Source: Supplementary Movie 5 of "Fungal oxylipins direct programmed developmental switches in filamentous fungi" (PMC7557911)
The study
The authors ask whether oxylipins (oxygenated fatty acids) made by the fungus itself act as developmental signals. They film young hyphae of Aspergillus fumigatus with or without the oxylipin 5,8-diHODE, and screen mutants lacking individual transcription factors.

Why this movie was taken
It shows one of those deletion mutants, ΔnsdC (ΔAFUB_089440, lacking a C2H2 transcription factor; made in a CEA10-derived strain), in glucose minimal medium containing only ethanol, the solvent control, so no oxylipin is added. Single panel, grey-scale transmitted light (the methods describe phase contrast with a 20x objective, at 37 °C); there is no fluorescent marker. The film covers 19 to 23.5 h after spores were inoculated; the printed clock runs from 0.009 to 4.509 h. The methods give one image every 15 min for this type of assay; the interval of this film is not stated separately. Scale bar 50 µm.

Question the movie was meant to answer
How does a young colony of this mutant grow and develop over these hours without added oxylipin?

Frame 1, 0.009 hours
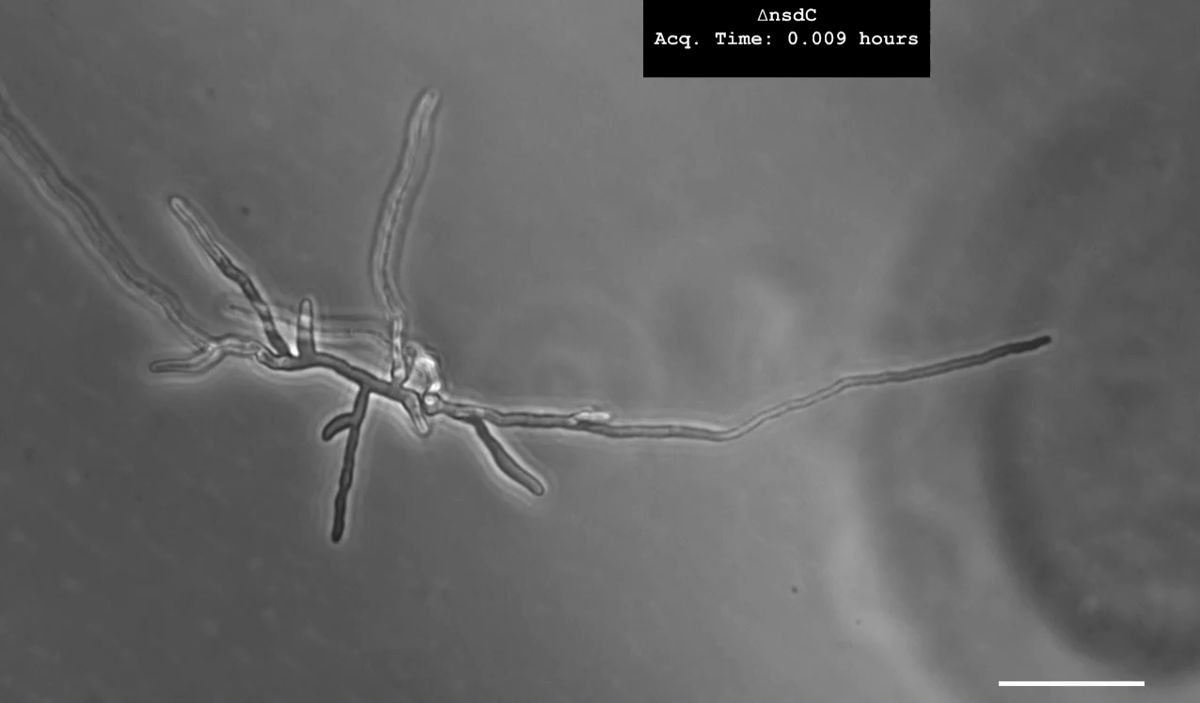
This young Aspergillus fumigatus colony is a network of tubular hyphae that lengthen only at their tips. In filamentous fungi generally, microtubules and motors carry secretory vesicles to a cluster behind each apex, the Spitzenkörper, and actin-guided exocytosis there delivers membrane and wall-building enzymes such as chitin and glucan synthases, while turgor pushes the soft new wall outward. Older wall stiffens, septa divide the tube into compartments, and a branch forms when a subapical site sets up a new polarity axis. The study asks whether the fungus's own oxylipins tune this choice between extending and branching. Here nsdC is deleted and only ethanol is present, so the film records the mutant's baseline, against which any 5,8-diHODE response must be judged; alone it cannot show what NsdC does.

At 19 h the colony is well past germination and already branched. One leader hypha runs more than 200 µm from the refractile centre, probably the germinated spore or spores, with a long bare stretch behind its tip. Laterals crowd the older hyphae instead, from short stubs to branches of about 50 µm or more, and one carries a secondary branch. Some hyphae blur as they leave the focal plane, so the colony is growing in three dimensions. Whether each tip is active needs later frames.

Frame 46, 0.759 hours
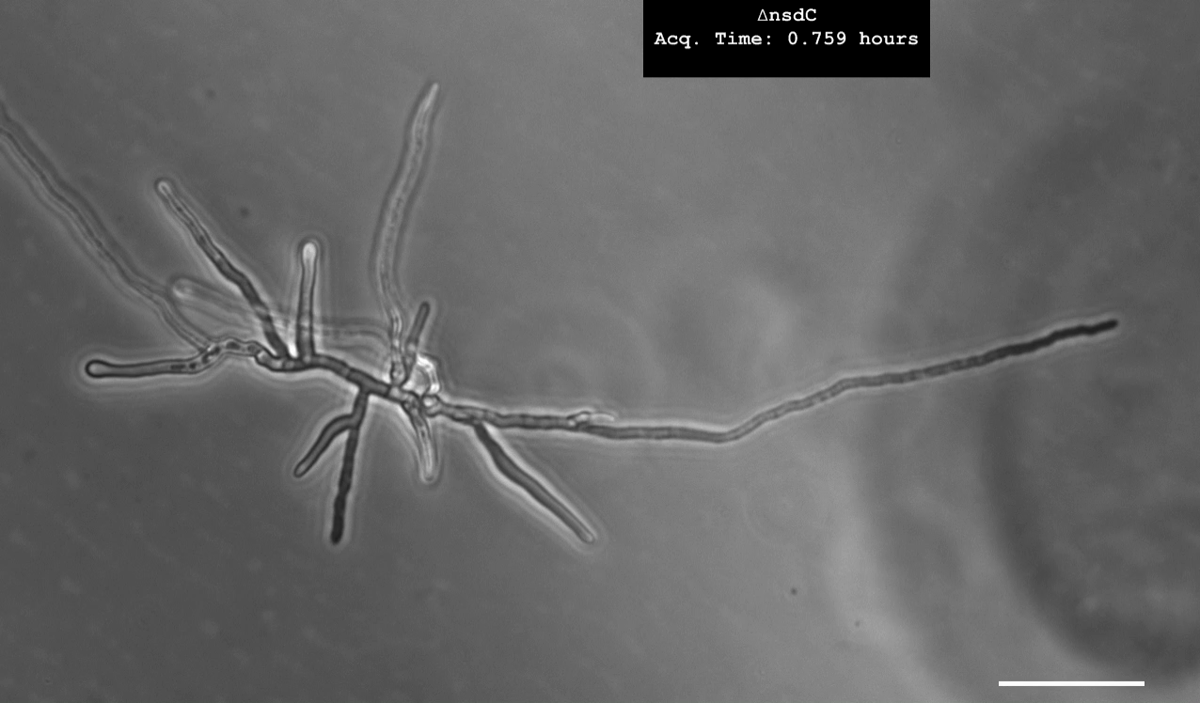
Most of the colony's apices are active, so growth is spread over many tips rather than reserved for the leader. The leader adds about 23 µm in 0.75 h (roughly 31 µm/h), but the left-pointing lateral and the one below the leader's base nearly match it at about 22 µm, and the upright stub gains about 20 µm. Each young branch has therefore assembled its own working secretory apex, probably supplied by cytoplasm from the older compartments.

A new branch also emerges beside the refractile centre, while the leader's long distal stretch stays bare. In other filamentous fungi an active apex often suppresses branching close behind it, which would fit.

Not every tip advances. The downward branch does not lengthen, although it stays in focus and its own side branch gains about 17 µm; the short branch beside the leader is almost still, and the long upper-left lateral gains only about 6 µm.

The fast left-pointing and upright laterals also change shape. The left apex is plain at 0.509 h, but by 0.759 h its sharply focused wall bulges to about 6 µm across on a stalk of about 4.5 µm, so surface growth is spreading beyond the extreme tip. Such swelling could be a stalled apex or the start of a spore-bearing head. Dark bodies near the base of the left lateral are probably dense inclusions or cytoplasm between vacuoles, since vacuoles usually look paler in phase contrast.

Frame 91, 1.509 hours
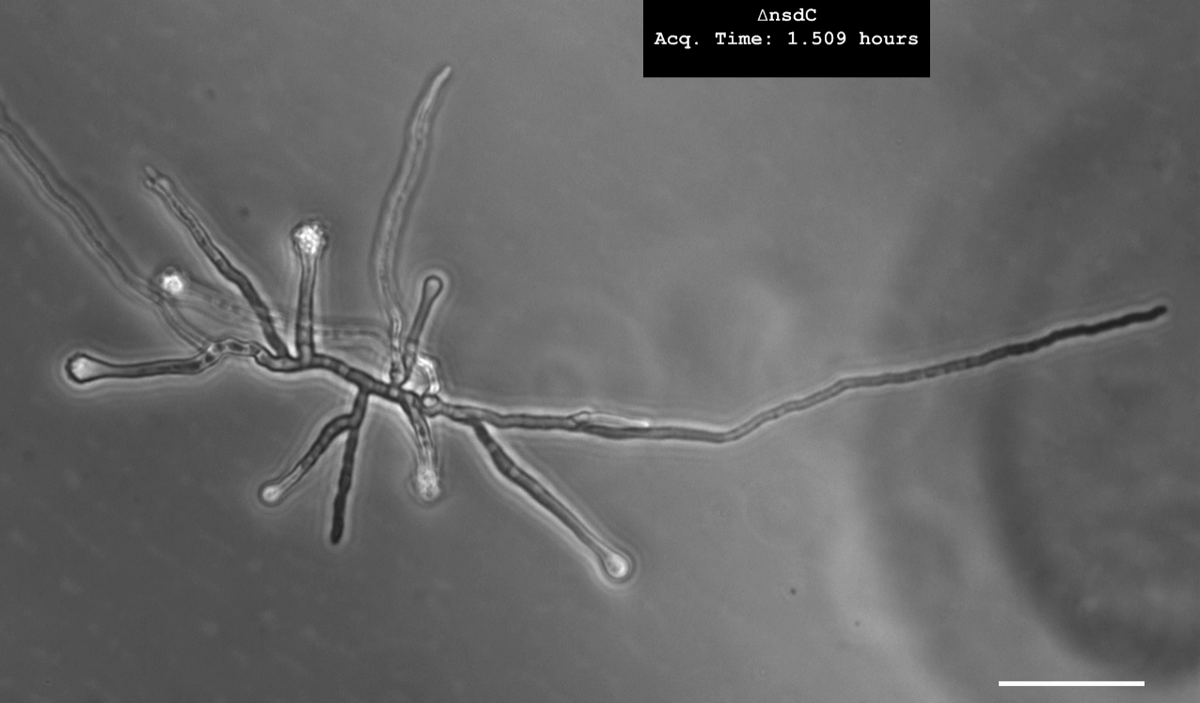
The colony is switching from vegetative branching to asexual development: many laterals are conidiophores, the stalks that bear spores. Their apices slow and swell, so surface growth has changed from tip-focused to nearly isotropic. The left-pointing and upright stalks gain only about 7 µm while the left end widens from about 6 to 10 µm into a vesicle. By 1.509 h the upright head is studded with small bumps, with similar roughening on several others, probably young phialides, the cells that will make conidia. Bursting tips could look granular too, but the regular bumps and intact stalks argue against it. In aspergilli, BrlA drives vesicle formation and AbaA phialide differentiation.

The long upper-left lateral swells only slightly and then, within one 15-min step, puts out two thin prongs. It is probably a reduced conidiophore with two phialide-like cells, though a tip split into two hyphae would look alike.

The leader stays vegetative, advancing about 17 µm, and the short branch beside it begins to extend again, so fate is set tip by tip. In A. fumigatus, losing nsdC lets conidiophores form in liquid minimal medium where the parent makes none, with brlA transcript about 25-fold higher (PMC8545099). The early heads here fit that. The study's wild-type CEA10 film in the same solvent shows only hyphae, but it covers 15-20 h, so the ages barely overlap.

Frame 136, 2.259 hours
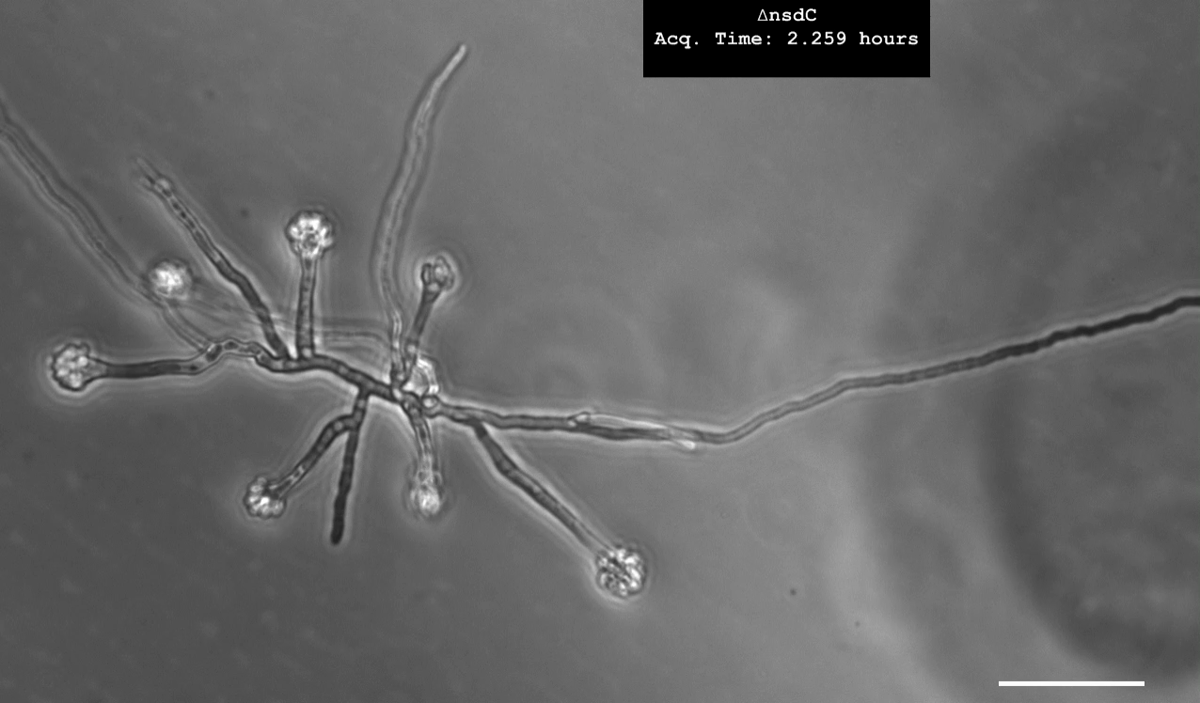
The conidiophores now build their spore-producing layer: each swollen vesicle sets up many polarity sites at once, and each site pushes out a short cell. In A. fumigatus this step, from isotropic swelling to many polarized apices, depends on reactive oxygen species made in the vesicle through the GTPase RacA (PMC4758643), unseen here. The lobes confirm the bumps as phialides, borne directly on the vesicle as is typical of this species. The upright head led; the lower-right head goes from smooth to lobed in a single 15-min step, and the left and lower-left heads are ringed with lobes within about 0.5 h, with the heads reaching roughly 14-17 µm across. Their stalks hardly lengthen, so growth has moved into the heads. The short stalk near the centre carries only a few lobes, perhaps because its vesicle is smaller. The two prongs on the upper-left lateral lengthen to about 10 µm without a full head forming.

The left stalk is at its darkest in phase contrast at 2.259 h, so it is probably still filled with dense cytoplasm that can supply the head; each phialide should also receive a nucleus, unseen here. No spore chains are clear yet.

Tip extension continues in parallel: the leader advances at about 23 µm/h until it leaves the field, and the branch beside it gains about 17 µm, its fate not yet visible. The downward branch stays in focus without advancing, so it remains stalled.

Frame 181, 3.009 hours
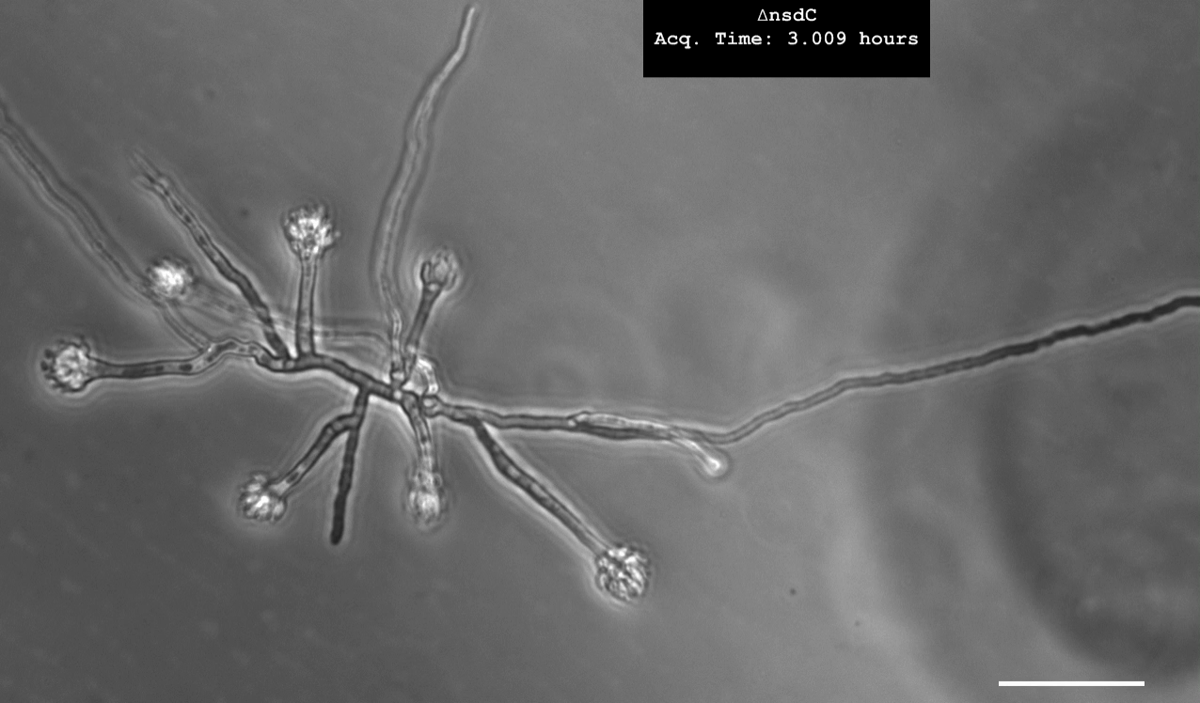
The phialides now lengthen, so the heads grow outward by extending many small cells at once. The upright and left heads change from smooth lobes to a ragged fringe, while their stalks stay the same length. Each phialide probably runs its own small secretory apex and narrows to a neck where conidia will form. From about 2.76 h a few round beads appear at the rims: one just off the upright head's flank and two, about 3 µm across, on the outer face of the left head. They are the right size for conidia and could be the first ones, but swollen phialide tips are not excluded and no chains are resolved.

The stalks start to empty. The left stalk, dark until about 2.26 h, becomes clearly paler by 3.009 h and the upright one pales too, while the stalled downward branch hardly changes. Growing vacuoles probably replace dense cytoplasm as it moves into the heads; conidiophore stalks of this species in agar are also highly vacuolated (PMC3764054).

The branch beside the leader bends away, gains about 12 µm and now ends in a rounded bulb, probably a new vesicle although it lies partly out of focus. It would be a late conidiophore, so commitment is staggered across the colony. The long upper hypha still extends about 15 µm with a tapered tip, so vegetative growth persists.

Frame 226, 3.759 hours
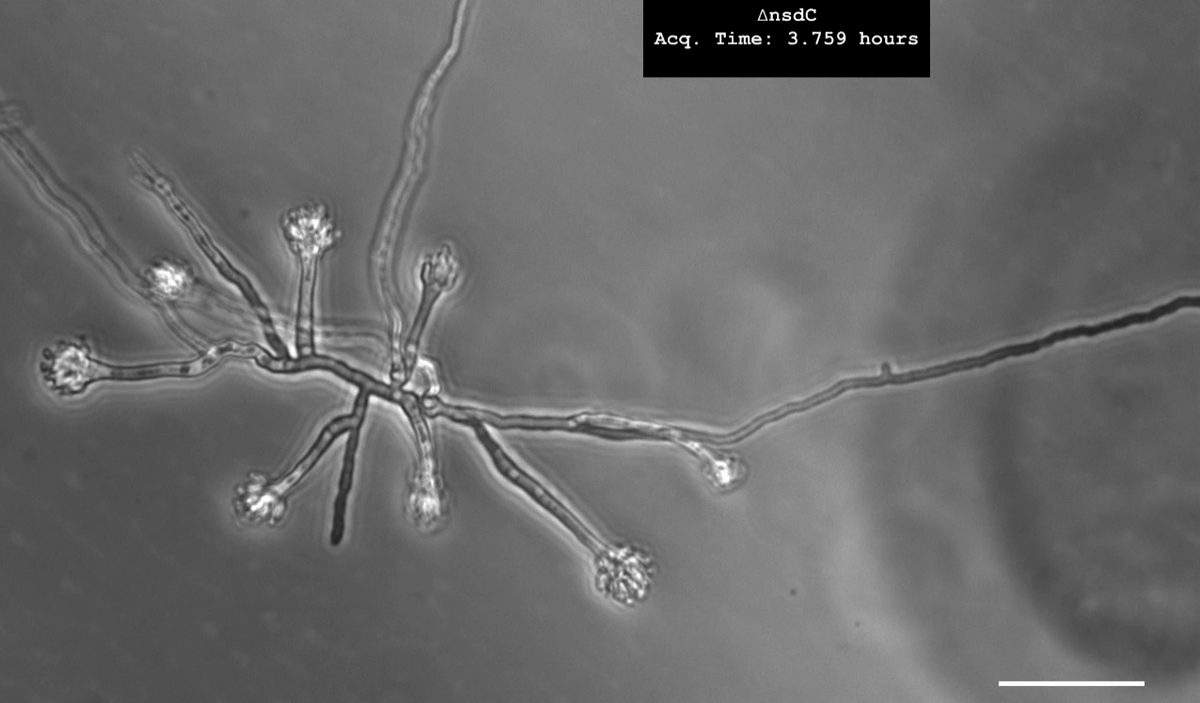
The last-committed branch, beside the leader, now makes the vegetative-to-sporing switch, confirming it as a conidiophore. Its end stays a small, nearly smooth bulb until about 3.5 h, then by 3.759 h broadens to roughly 14 µm and turns lumpy as its stalk barely lengthens. Vesicle swelling and phialide initiation therefore follow closely, probably as secretion spreads over the apex and then splits among many new polarity sites; defocus hides the individual phialides.

The older heads change little in size, but their cells take shape. On the lower-left head a phialide resolves as a flask with a narrow neck ending in a small knob, which supports the identification. The beads on the left and upright heads stay single, about 3 µm at the left head, where they gain a clear dark rim; they may be first conidia, but none has gained a second in line. The left and upright stalks keep paling, probably through vacuolation.

The leader also stops being bare: a faint bump at 3.0-3.26 h becomes a stub about 5 µm long, more than 100 µm behind its apex, now outside the field. By 3.759 h faint bumps also appear on the long upper hypha and the one at upper left. This fits weakening apical suppression with distance, though new septa could also have favoured the sites. Their fate is undecided. The long upper hypha's tip passes out of view, and the downward branch remains stalled.

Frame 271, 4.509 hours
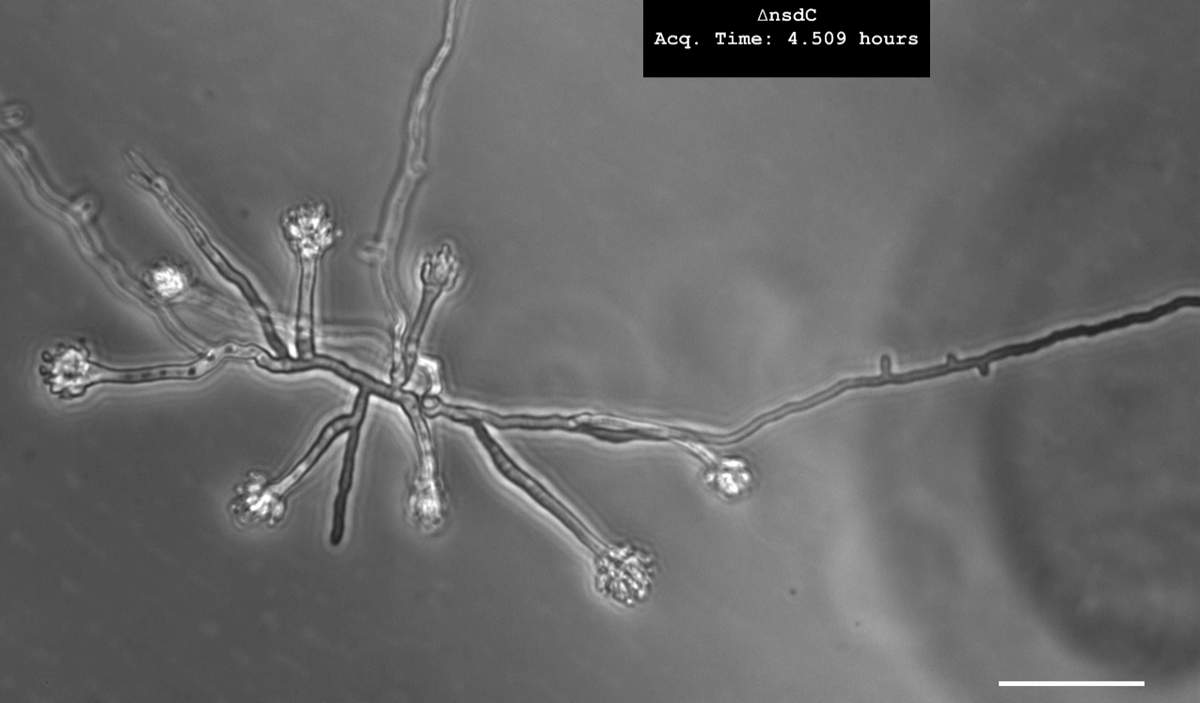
The vegetative hyphae continue a new round of lateral branching while the older conidiophore heads barely change. On the leader, the first stub reaches only about 7 µm and stops gaining after about 4.26 h, and two more appear by 4.26-4.5 h, roughly 23 and 34 µm closer to the tip and on opposite sides. The bumps on the long upper hypha and the one at upper left become plain, rounded outgrowths, though defocus hides their shape. Branching has therefore started on three separate hyphae within about an hour of the leader's first stub. Probably vesicle supply from the lengthening tubes now exceeds what each apex uses, or new septa have opened sites; neither is visible. The leader's stubs extend far more slowly than the first laterals did, so their polarity machinery may still be assembling, and their fate is open.

The late head beside the leader resolves into lobes, supporting phialide formation. The older heads keep their few single beads for more than an hour without forming chains, so repeated spore production is not demonstrated. Wild-type A. fumigatus conidiophores embedded in agar also make phialides but no conidia until they reach air (PMC3764054), whereas ΔnsdC made conidia in shaken liquid over 5 days (PMC8545099), so lack of air contact or of time could explain the pause. The mutant thus both branches and starts conidiation without added oxylipin; measuring NsdC's contribution needs an age-matched wild type.

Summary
The colony runs two programmes from one connected network: polarized tip growth, which extends hyphae and makes branches, and asexual development, which turns selected branches into conidiophores. At 0.009 h (about 19 h after inoculation) it is already branched. By 0.759 h most apices are extending, the leader at about 31 µm/h and several laterals at similar speeds, and two laterals have begun to swell. By 1.509 h seven laterals have bulbous ends, at stages from smooth vesicle to bumpy head, and an eighth, the upper-left one, has swelled slightly and made only two prongs. By 2.259 h most heads carry lobes, read as phialides, which form a ragged fringe by 3.0 h while the stalks stop lengthening and then pale, probably by vacuolation. Growth has thus moved from a single apex to many small polarity sites per head. A further full head forms late, beside the leader, at about 3.5-3.76 h. The leader and the long upper hypha remain tubular until their tips leave the field. From about 3.0-3.26 h to 4.509 h, new stubs appear along the long hyphae. The older heads then change little: a few carry single, roughly conidium-sized beads from about 2.76-3.0 h, but no chains are resolved.

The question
For this colony the movie gives a clear description: without added oxylipin, the mutant extends, branches and builds conidiophores. Frames 0.009 and 0.759 h show extension and branching, 0.759-3.759 h show vesicles and then phialide-like cells, and 3.0-4.509 h show renewed budding of laterals. The answer about the mutant in general is only partial. This is one colony, some hyphae are out of focus or leave the field, and spore chains are not demonstrated. The study's CEA10 wild type in the same solvent shows only hyphae, but at 15-20 h, so it is not age-matched. Other work supports a role for NsdC: A. fumigatus ΔnsdC makes conidiophores in liquid minimal medium where its parent and complemented strains do not, with raised brlA (PMC8545099). The early conidiation here fits that but does not prove it. Without a 5,8-diHODE movie, the mutant's response to the oxylipin remains unknown.

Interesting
First, neighbouring apices take different fates: laterals near the centre become conidiophores almost together while the long hyphae stay vegetative. Compartment age or local signals might set competence. The pattern is clear, the cause a guess. A brlA-promoter reporter filmed alongside age-matched wild type and a complemented strain would test when each branch commits and whether NsdC matters.

Second, the downward branch stalls from the start while its own side branch becomes a conidiophore. The side branch may take its secretory supply, or the parent apex may be damaged. The arrest is certain, the competition speculative. Labelled secretory vesicles, or laser ablation of the side branch at its emergence, could distinguish these.

Third, development seems to pause after phialides form: beads appear at the rims but stay single for more than an hour. In agar, wild-type A. fumigatus phialides make no conidia until they reach air (PMC3764054). That the beads stay single is clear; that they are conidia, and that lack of air stops them, is a guess. A wall stain, and longer filming with and without an air interface, would test this. The same longer film would show whether the stubs on the long hyphae become branches or a second wave of conidiophores.

